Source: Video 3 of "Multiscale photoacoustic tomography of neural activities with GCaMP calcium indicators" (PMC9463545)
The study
The authors test whether photoacoustic (PA) imaging, which detects ultrasound emitted when tissue absorbs laser pulses, can record neural activity in flies and mice expressing GCaMP calcium indicators.

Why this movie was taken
It tests volumetric recording by photoacoustic microscopy in a living Drosophila, with the cuticle over the brain removed. GCaMP5G is expressed in cholinergic neurons; its absorption at 488 nm, and so its PA signal, rises when it binds calcium. The volume lies in the antennal lobe region, 100 µm (x) by 40 µm (y) by 270 µm (z), built from a 2D scan at 1 volume per second. Ethyl acetate odor is puffed onto the antennae. Centre: the volume with a depth scale; grey is normalised PA amplitude (structure), black-red-yellow is fractional PA change, 0 to 50%. Right: fractional PA change over time; which part of the volume it represents is not stated. The yellow dashed box probably marks the odor period. The printed clock runs from 0 to 50 s; a label gives the stimulus state.

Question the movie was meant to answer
Does the PA signal in the volume change around odor delivery and, if so, when and at which depths?

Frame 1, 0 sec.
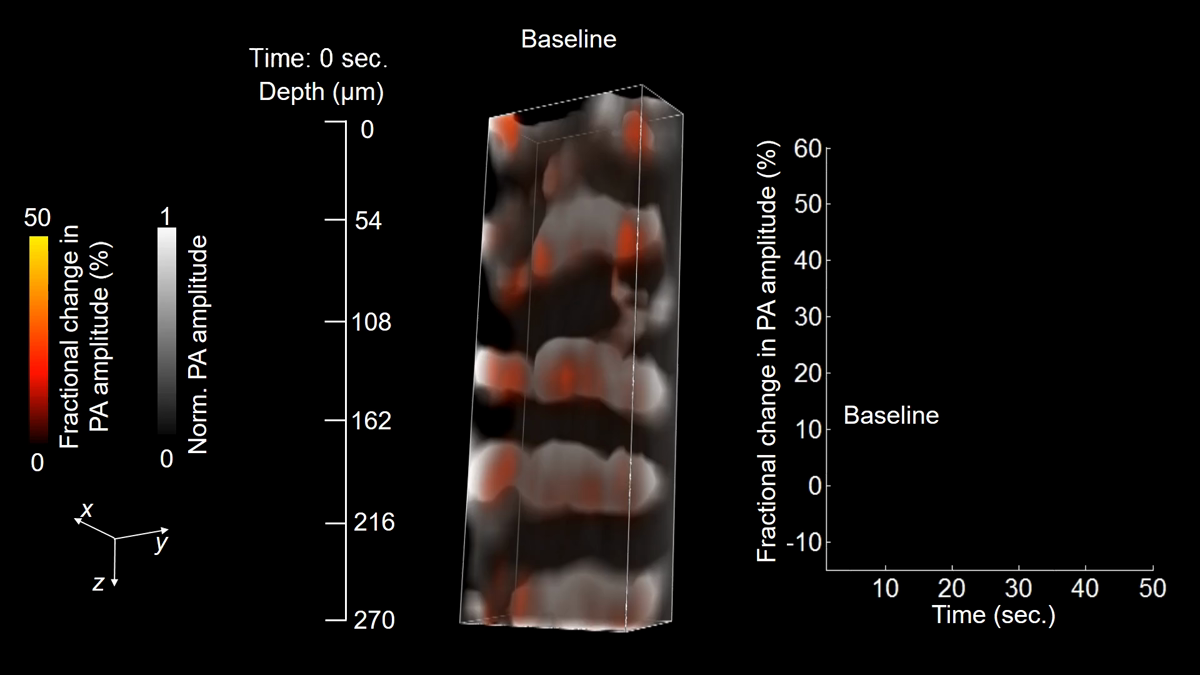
The antennal lobe is the fly's first olfactory relay. Olfactory receptor neurons send axons from the antenna into its glomeruli, where they release acetylcholine onto projection neurons that carry the odor message to higher brain centres. Both the receptor neurons and most projection neurons are cholinergic, so GCaMP5G should report input and output together; the mostly GABAergic local neurons that restrain them should be largely unlabelled. In other fly work, ethyl acetate strongly excites a subset of receptor types. Spikes then open voltage-gated calcium channels, and calcium-bound GCaMP5G absorbs more 488 nm light, raising the PA signal. The experiment asks whether this odor-driven calcium rise can be detected, and at which depths.

The lobe region is now at rest, labelled baseline, with no trace plotted yet. The tissue's absorbers appear as bands near 50–80, 120–155, 175–210 and 245–270 µm; their fairly regular spacing could partly reflect acoustic echoes, so I would not equate each band with a neuropil layer. Scattered patches already show modest fractional increases at several depths. They could be spontaneous activity, which receptor and projection neurons are known to have, but noise or brain motion could look the same, especially as the scale hides decreases. Any odor response must rise above this background.

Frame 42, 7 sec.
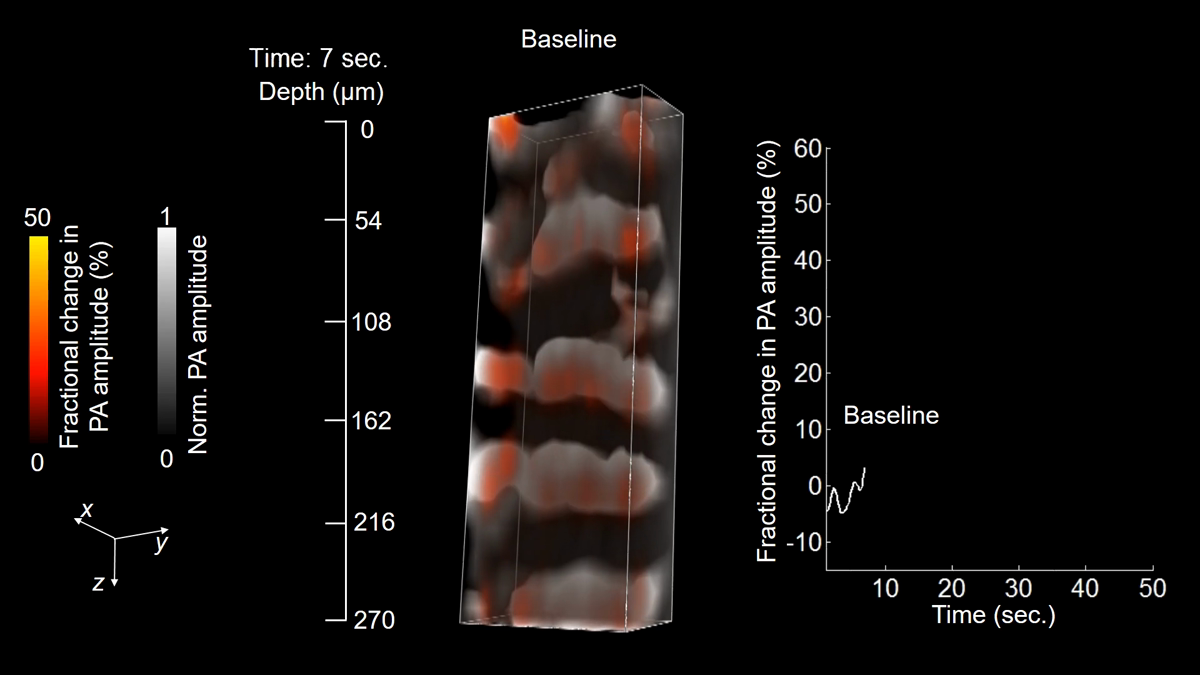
The lobe is still unstimulated, and its signal wanders without an event that stands out. The trace swings between about −5% and +3%, dipping near 3 s and ending at its highest point so far. This sets the background an odor response must exceed; the late rise is no larger than the earlier swings.

The patch in the 50–80 µm band and the one at the top corner stay put for all 7 s. Spontaneous bursts should come and go, since GCaMP5G in other preparations loses its calcium signal within about a second, so these patches suggest sustained tonic firing or an offset from the reference volume. At 120–155 µm the increase fades in the first seconds, then spreads along the band by 6–7 s, with a weaker gain at 175–210 µm. Receptor neurons firing without odor could drive projection neurons together, but brain motion, laser drift or shared echoes could also link depths. One volume per second cannot resolve individual spikes.

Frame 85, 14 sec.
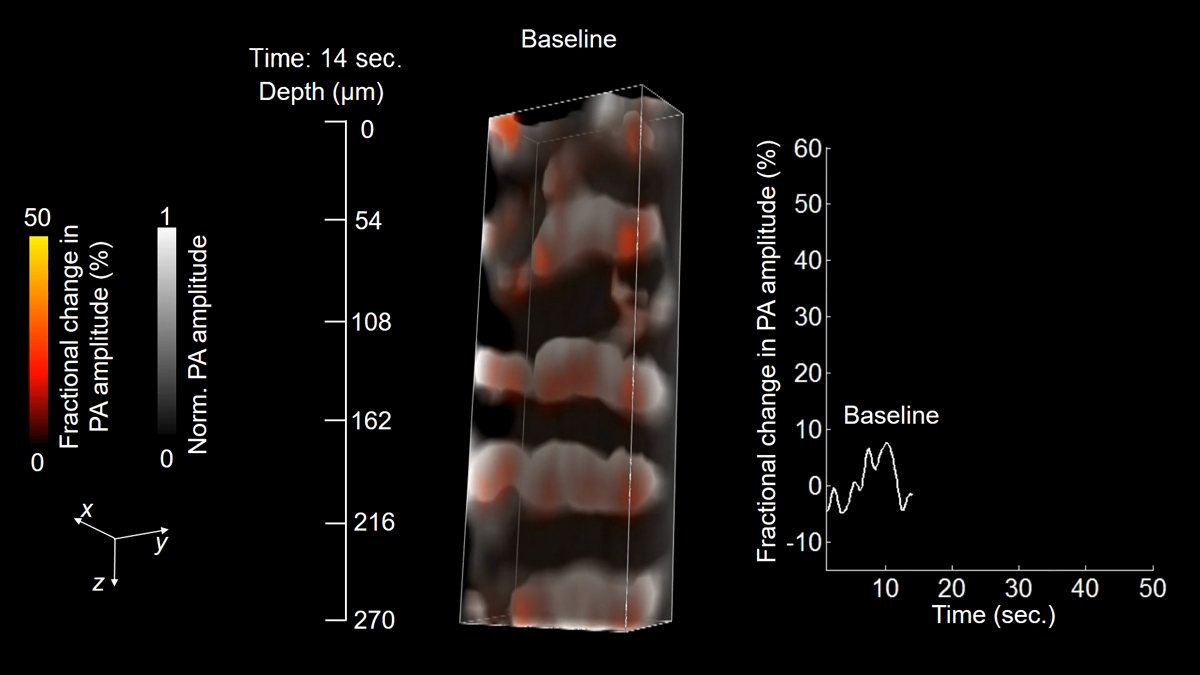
Without odor, part of the lobe goes through two bouts of raised signal in quick succession. Gain at 120–155 µm peaks near 7 s, dips at 8 s, peaks higher at 9–10 s and is low by 12 s, with a partial return at 13 s. The trace follows about half a second later, with humps of about 7% near 7.6 s and slightly more near 10 s, then a drop to about −4% near 12–13 s. Resting swings of this size raise the background an odor response must beat.

The 50–80 µm patch weakens as the deeper band peaks, then strengthens as it fades, so my earlier "stays put" was too strong. That opposition weakens laser drift as the whole cause. The middle of the 175–210 µm band does share the 120–155 µm swing, but only faintly, so an acoustic echo or shared activity could link those two. Spontaneous receptor-neuron firing, relayed to projection neurons, could raise calcium locally, and a lull would let it be pumped out. Slight brain motion, from muscle or pumping, could still shift absorbers and produce the same opposing changes.

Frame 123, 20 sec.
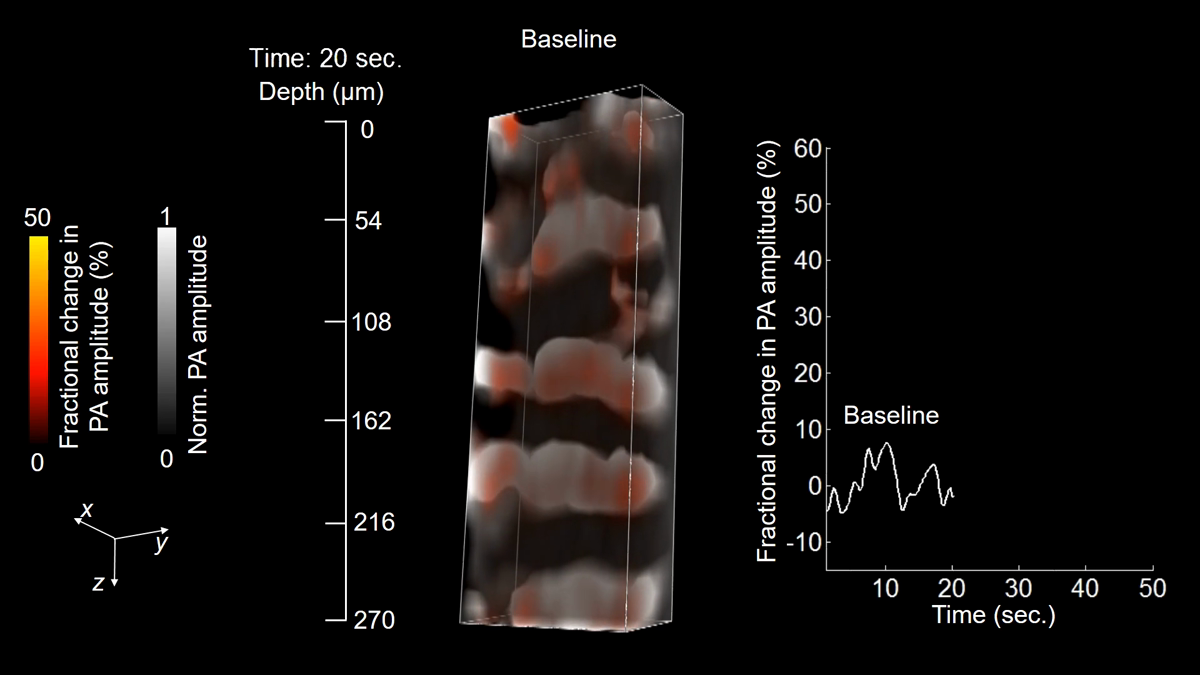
Without odor, the lobe goes through a second, smaller swing. The trace climbs to about 4% near 17 s, against more than 7% at 10 s, falls to roughly −3.5% by 18.6 s, partly recovers to about zero and ends near −2%. Gain at 120–155 µm is raised at 15–17 s, almost gone from its middle at 18 s and partly back by 19–20 s. The drawn trace runs roughly half a second behind the volume; allowing for that, it rises, dips and recovers with this band, which makes the band a good candidate for its source.

The 50–80 µm patch stays moderately raised alongside the deeper band at 16–17 s, then fades by 20 s. The opposing changes I described earlier are therefore not a fixed relationship, which argues against one repeated tissue shift as the whole cause. Loosely coordinated spontaneous firing of receptor and projection neurons could probably do this, with calcium cleared between bouts, but irregular motion or noise remains possible. Swings of several percent are thus this preparation's resting range, which an odor response must clearly exceed.

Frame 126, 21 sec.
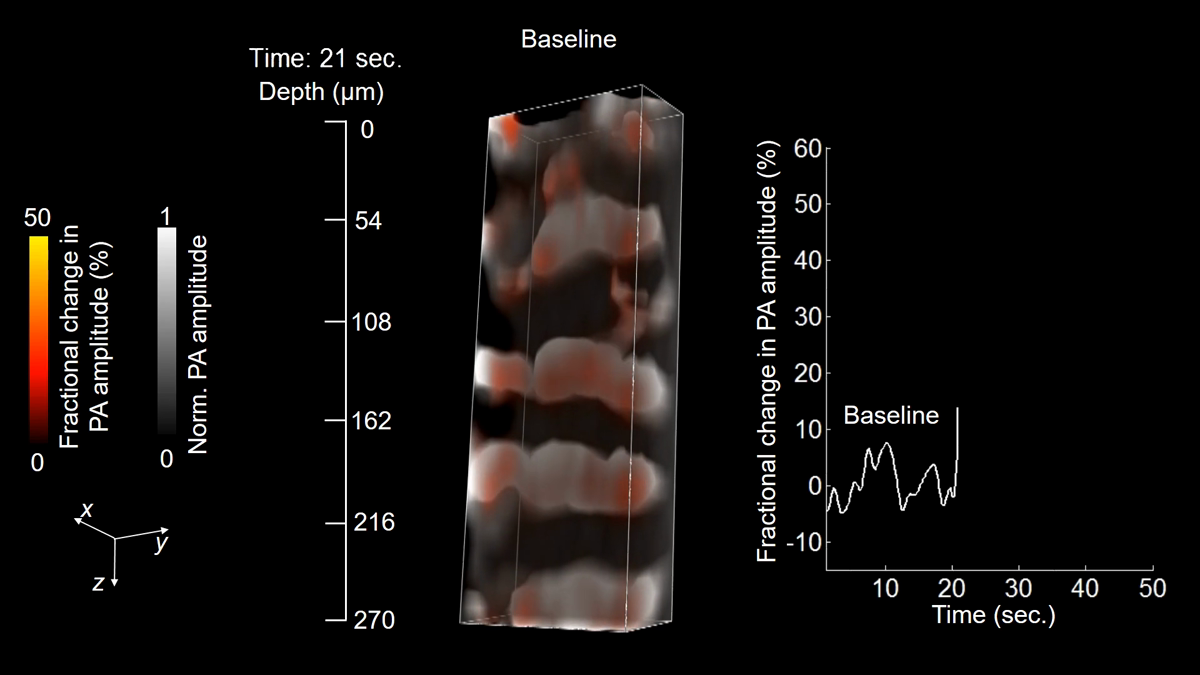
The lobe's signal breaks out of its resting range: the trace turns up from about −2% to roughly 14% in under a second, nearly twice the earlier 7% maximum and steeper than any resting swing. This is probably the start of the odor response, with receptor neurons firing together, releasing acetylcholine and driving projection neurons so that calcium enters both faster than it is cleared. In other fly work, both cell types respond within a fraction of a second, so this speed fits.

Two things hold back that reading. The label still says baseline, so the odor may have arrived just before the label changes, or the rise is not odor-driven. The volume also shows no matching gain at any depth, probably because it updates only once per second, so the source cannot yet be placed. A puff that jolts the antennae and brain could also produce an abrupt jump.

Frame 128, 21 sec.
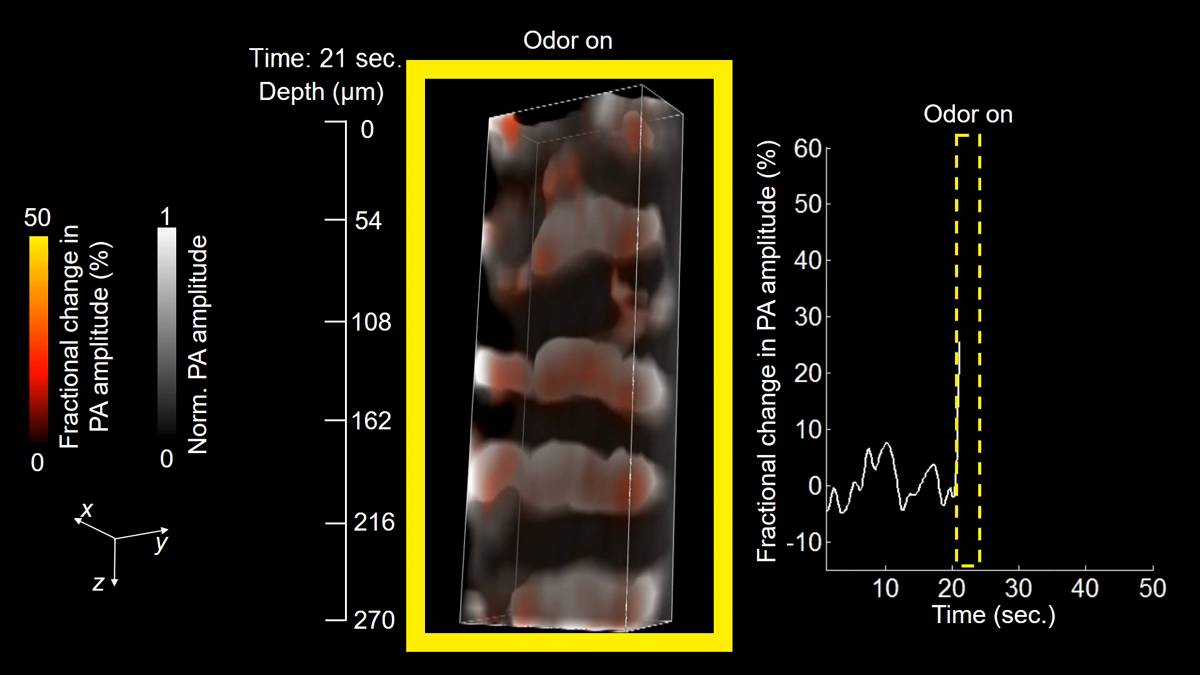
The lobe's signal keeps climbing as the label switches to "Odor on": the trace goes from about 14% to about 26%, more than three times the largest resting swing, with no sign of levelling off. The dashed box begins at about 20.5 s, almost exactly where the trace turned up, so the apparent lead over the odor that I noted earlier is probably a labelling lag. That timing favours receptor neurons being recruited by ethyl acetate and exciting projection neurons, with calcium loading GCaMP5G in both, although a jolt from the puff would begin at the same moment.

I leaned too much on the speed before: at one volume per second, the smooth steep line is probably drawn between successive measurements, so it cannot give a subsecond onset. The volume still shows the pre-odor pattern at every depth, so it cannot yet say which part of the lobe is responding.

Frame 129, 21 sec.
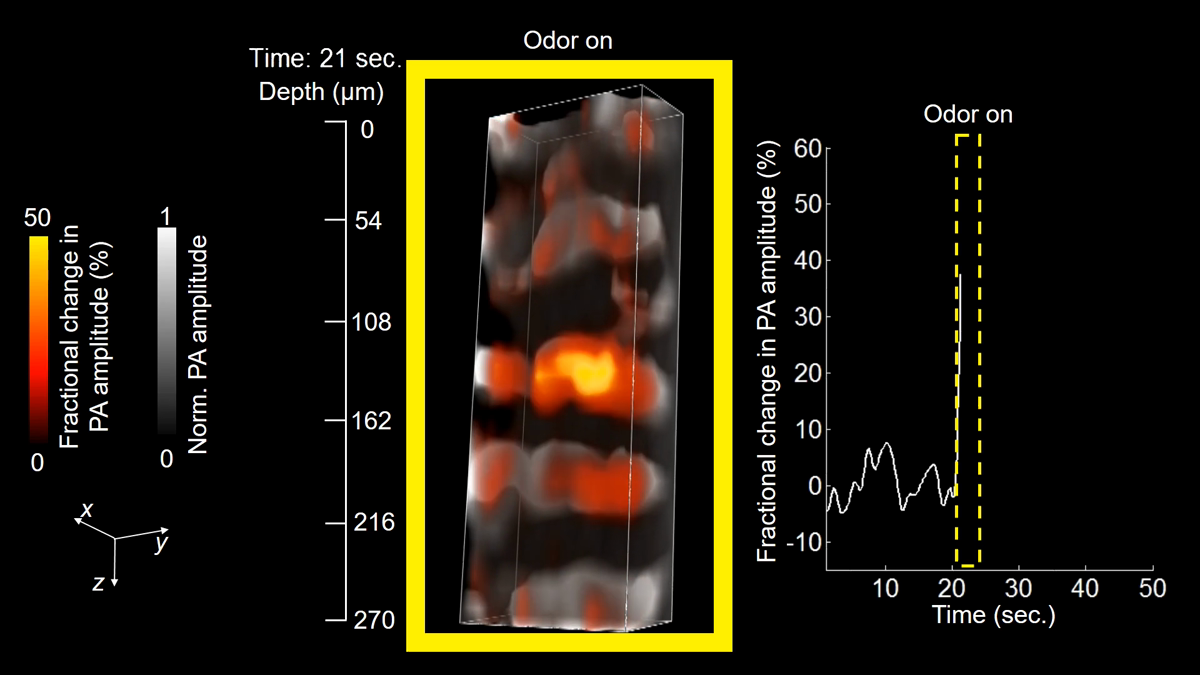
The lobe's odor response now has a place: calcium probably surges in cholinergic neurites at 120–155 µm, where the gain reaches nearly the top of the 50% scale in a core about 20 µm deep and spreads more weakly along the band. The trace reaches about 37%, roughly five times the largest resting swing, and is still rising.

The gain is selective. At 175–210 µm it is moderate and mainly on one side, at 50–80 µm only small patches strengthen, and the deepest band gains just a narrow spot, roughly below the core. In other fly work, ethyl acetate activates particular receptor neurons and their glomerulus (PMC5490255), so receptor-neuron terminals and projection-neuron dendrites could form the core, though no glomerular borders are resolved. Such unevenness argues against laser drift. The deeper gain does not copy the core's shape, but a spot below the core is also where an echo would fall. Near the surface, one corner patch dims to about half while the opposite one brightens; a jolt from the puff could do that. The grey structure is apparently a fixed reference, so its steady outlines cannot exclude movement.

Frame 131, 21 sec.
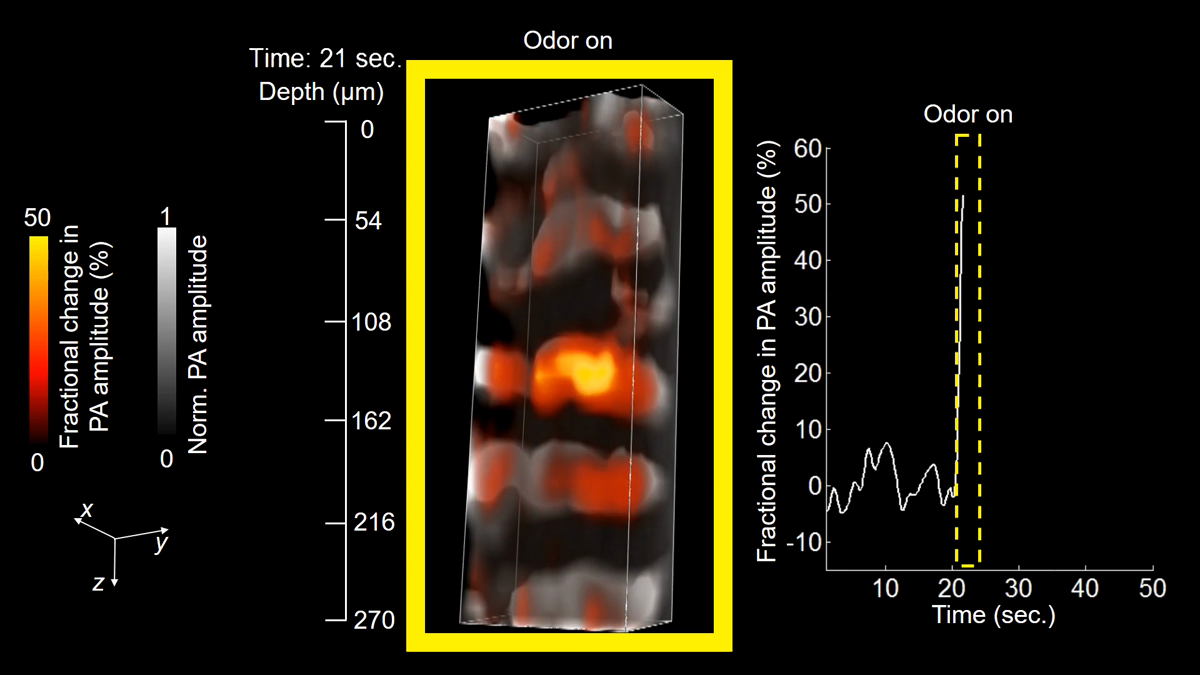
The odor response is still building but starting to slow. The trace climbs from about 37% to 52%, roughly seven times the largest resting swing, and its last step is about half the one before. Calcium entry into the responding neurites probably still outpaces removal, but by less. In other fly work, projection neurons fire hardest at odor onset because their input synapses depress rapidly (PMC4466247), and GABAergic local neurons shorten the response (PMC5960692). Either could contribute, but with one volume per second the bend may simply be the line curving between measurements.

The volume is unchanged, so the spread of activity cannot be followed here. The trace's size is still informative: with most tissue well below 50%, it cannot be a whole-volume average and probably comes from the 120–155 µm core, the same band whose resting swings it followed before the odor.

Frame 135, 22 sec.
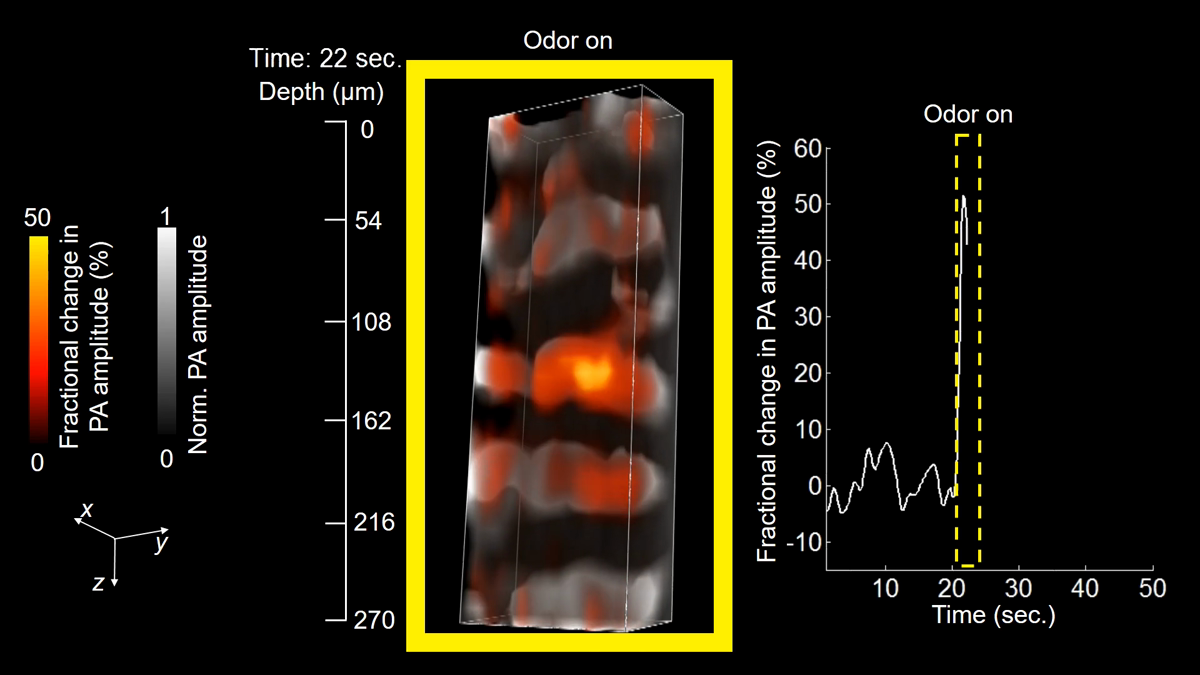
The odor response has passed its peak and started to fall while the odor is still marked as on. The trace tops out near 52%, about a second after the box begins, then drops to about 43%, so the earlier bend was a real approach to a peak. Calcium is now probably being removed from the cholinergic neurites faster than it enters. In other fly work, projection neurons fire hardest at odor onset and then settle to a lower tonic rate (PMC4466247), through synaptic depression and inhibition. A puff already weakening at the antennae would look the same.

At 120–155 µm the strongest gain contracts to a compact spot and loses its side extension, though the surrounding band stays raised. A uniform decline would also shrink the brightest area, so this need not mean neurites fall silent in sequence. The core and trace fall together, supporting the core as the trace's source. The one-sided gain at 175–210 µm and the spot in the deepest band also weaken, by about a third, much as the trace is doing. Shared input could explain this, but so could an echo of the core. One superficial corner instead brightens further, so not all tissue follows one time course.

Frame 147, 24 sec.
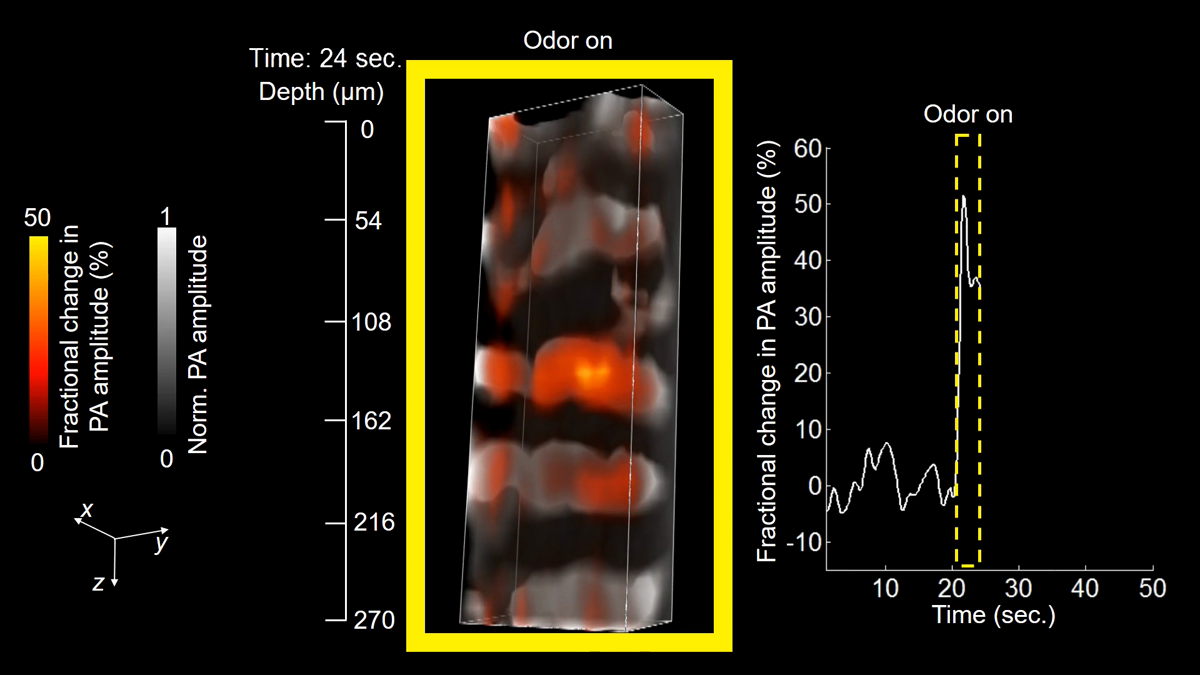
The odor response has settled from its peak into a plateau: the trace falls to about 35% by 23 s, then levels off with a small bump to about 37%, still roughly five times the largest resting swing. Because purified GCaMP5G loses calcium with a half-time of about 0.3 s (PMC3586699), this plateau suggests that receptor neurons keep driving projection neurons at a lower rate. In other fly work, projection neurons show just this phasic onset followed by tonic firing (PMC4466247). The plateau makes a quickly fading puff less likely, though lingering odor or slow calcium clearance could contribute.

The gain stays centred at 120–155 µm, so the same neurites probably sustain the response. Their core widens slightly from 22 to 23 s, as the trace makes its small bump, then shrinks and dims by 24 s, when gain at 175–210 µm also softens; the trace, which runs about half a second behind the volume, has barely begun to drop. The core and the 175–210 µm gain therefore keep one time course. Narrow patches along the outer edge, near 35–55 and 80–95 µm, have appeared since 22 s, later than the core; slower activity or tissue movement could produce them.

